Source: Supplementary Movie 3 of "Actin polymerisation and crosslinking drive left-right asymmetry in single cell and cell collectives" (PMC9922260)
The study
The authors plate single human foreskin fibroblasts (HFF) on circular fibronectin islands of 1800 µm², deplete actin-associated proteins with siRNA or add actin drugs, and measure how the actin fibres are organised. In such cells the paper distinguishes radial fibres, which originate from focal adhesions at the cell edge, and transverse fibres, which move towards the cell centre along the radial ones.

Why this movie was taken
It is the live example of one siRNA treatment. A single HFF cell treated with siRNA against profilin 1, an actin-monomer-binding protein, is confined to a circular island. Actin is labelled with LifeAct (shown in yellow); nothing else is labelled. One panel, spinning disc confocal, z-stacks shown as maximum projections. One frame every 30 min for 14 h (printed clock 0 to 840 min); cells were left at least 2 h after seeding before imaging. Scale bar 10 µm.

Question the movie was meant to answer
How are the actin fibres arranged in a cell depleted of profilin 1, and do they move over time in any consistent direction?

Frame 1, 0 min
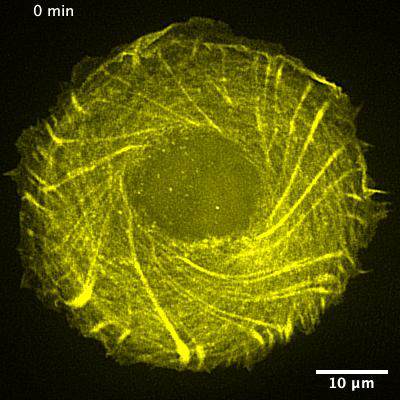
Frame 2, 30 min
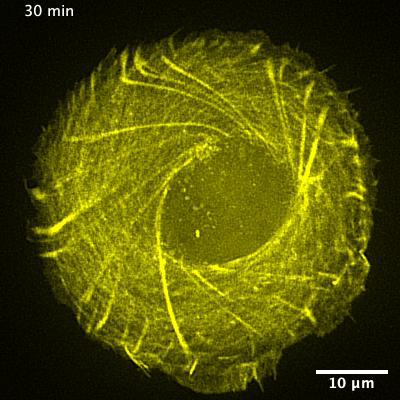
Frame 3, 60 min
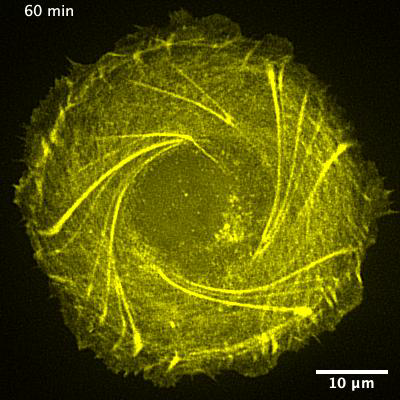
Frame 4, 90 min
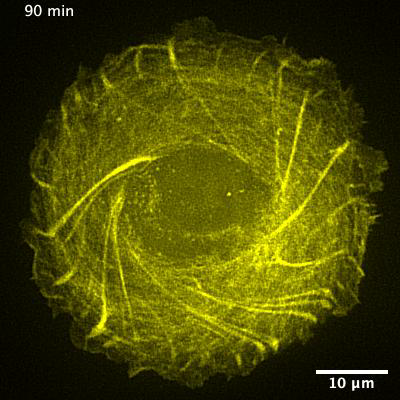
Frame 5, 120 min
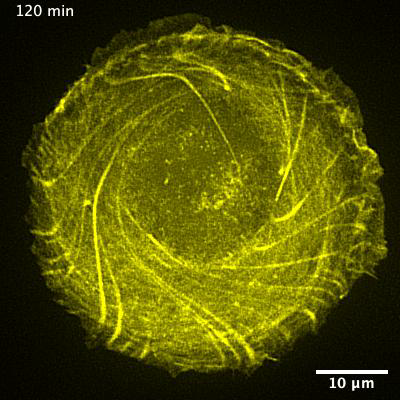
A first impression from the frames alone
Clockwise pinwheel, opposite to the usual sense, survives repeated replacement of its fibres. Seen: in nearly every frame the inner ends of the long fibres lie clockwise of their anchors, although individual bundles vanish within 30-60 min and the array is largely dismantled at 180, 510 and 630 min. Each rebuild has the same hand. Known (cited in the notes): untreated fibroblasts on such islands usually swirl counter-clockwise. Inference: the sense is stored in something longer-lived than a fibre, such as adhesion or formin polarity, the crosslinked network or steady flow, and may be reversed rather than merely weakened by low profilin. One cell without a knockdown measurement cannot establish the cause.

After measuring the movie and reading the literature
Clockwise actin pinwheel: real, already the paper's result
In this one profilin-1-depleted cell the long actin fibres lean clockwise in all 29 frames over 14 hours while the pattern changes beyond recognition every half hour, but the authors already report the clockwise sense, and two drug movies in which the sense flips within about an hour speak against a long-lived memory of it.

A fibroblast spread on a round island arranges its actin bundles like a pinwheel, normally turning counter-clockwise. This cell, depleted of profilin 1, was said to turn clockwise throughout although its fibres keep being replaced, and so to hold its sense in something longer-lived.

The decisive test, restoring profilin or regrowing actin in a live profilin cell, is not in these movies. What follows about mechanism is inferred from drug-treated cells.

The sense is real. In 29 of 29 frames the long fibres have their inner ends clockwise of their anchors, 503 of 524 segments, mean tilt 42 degrees. A wrong centre does not produce this, and 2 of 2 steady control cells score counter-clockwise in every frame. The pattern changes fast: after 30 minutes its correlation is 0.03, where the control cell keeps 0.20 after 40 minutes. Three statements need trimming. The array is not dismantled at 180 minutes, only dimmer. At 510, 630 and most at 810 minutes it is sparser but never gone. And half-hour frames cannot separate replacement from fibres being swept along. Tilt also weakens late, as in the control.

The memory idea fares worse. In 2 of 2 cells whose drug condition changed, the sense flipped: within about an hour of adding latrunculin, and within about half an hour of washing it out. The pattern of roots near the edge stayed recognisable, though fading, and by eye the same fibres bent over. Retained roots therefore do not fix the sense. One enucleated cell kept in latrunculin behaved like the profilin cell: pattern lost within an hour, 58 of 58 frames clockwise. The simplest account is a standing rule: current actin chemistry decides which way fibres lean. I put this at 70%. Against certainty, the fine texture in one drug movie flips along with the bundles, so a quickly re-forming network could carry the sense, and in the other its sign departs from the bundles.

The clockwise sense is the paper's own result, with 127 knockdown cells, controls and rescue, repeats in fixed cells, blots and drug reversal. Only the frame-by-frame sign and the turnover are unplotted; a reviewer had asked for the time course.

One by-product: in 4 of 4 cells under constant conditions, short streaks at the very rim lean opposite to the fibres inside, clearly in three and weakly in the control. It followed the flip in only 1 of 2 drug-change cells, and the paper's plotted outer ring has the opposite sign. What the streaks are is untested.

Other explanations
1. Sense stored in something longer-lived than a fibre (adhesions, formin polarity, network, steady flow): about 20%. For: sign outlasts pattern in 1 profilin and 1 enucleated latrunculin cell. Against: flips in about 20-60 min over partly retained roots in 2 of 2 drug cells; clockwise tilt persists without mDia1, -7.7 deg in 137 double-knockdown cells. Other formins, steady flow or a network that re-forms within the hour are not excluded. In the profilin cell the texture between bundles has little signed order inside the rim (0.01-0.03), no support for a clockwise background network but no exclusion.
2. Fibres moved and bent rather than replaced, as a substantial contributor: about 35%; it can coexist with either account. Untestable at 30 min.
3. Chance clockwise cell, not caused by knockdown: about 5-10%. No knockdown level was measured in this cell. The control histogram has almost no negative cells; the knockdown histogram is mostly negative with a positive minority.
4. Mirrored movie: under 2%. The 60-min frame has the same hand as Fig. 3b; controls come out counter-clockwise by the same measure. Raw orientation cannot be checked.
5. Centre or detector bias: under 2%.

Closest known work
PMC9922260 (source, opened) is the nearest: same cell, same clockwise sense, with population, rescue and drug reversal. Left over: sign per frame (29/29) and pattern decorrelation within 30 min in this cell.
PMC6432717 (opened in passages): control fibroblasts on the same islands swirl counter-clockwise until linear fibres form; 20 nM latrunculin A gives swirling, directed clockwise, in 12 of 40 keratinocytes filmed overnight. Same: sustained clockwise swirl under an actin-monomer perturbation. Differs: cell type, no profilin.
PMC12387757 (opened in passages): Caco-2 nuclei rotate clockwise for more than 8 h, and still do so when chiral stress fibres are lost. Same: chirality does not reside in particular fibres. Differs: epithelial, other driver.
PMC10942803 (not opened; abstract): C2C12 cells counter-clockwise on rings, clockwise under latrunculin A.
Tee et al. 2015: cited as the first description; not found by the search, not opened.

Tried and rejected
First detector, without background normalisation and with a strict threshold, missed visible bundles and found a single segment at 810 min, scored -1 deg (0 of 1 clockwise); replaced. Lags of 10 and 20 min listed for the main movie are the 30-min lag rounded up and are not used. Single-bundle matching across 30 min was not attempted, since correlation is near chance. Comparison of my angles with the paper's histograms was rejected (different selection). Nuclear-edge ridges probably lower the clockwise fraction at 480-510 min (overlay); not corrected. Not run, because not possible with these files: knockdown level in this cell, live rescue, a second profilin 1 movie, faster sampling.

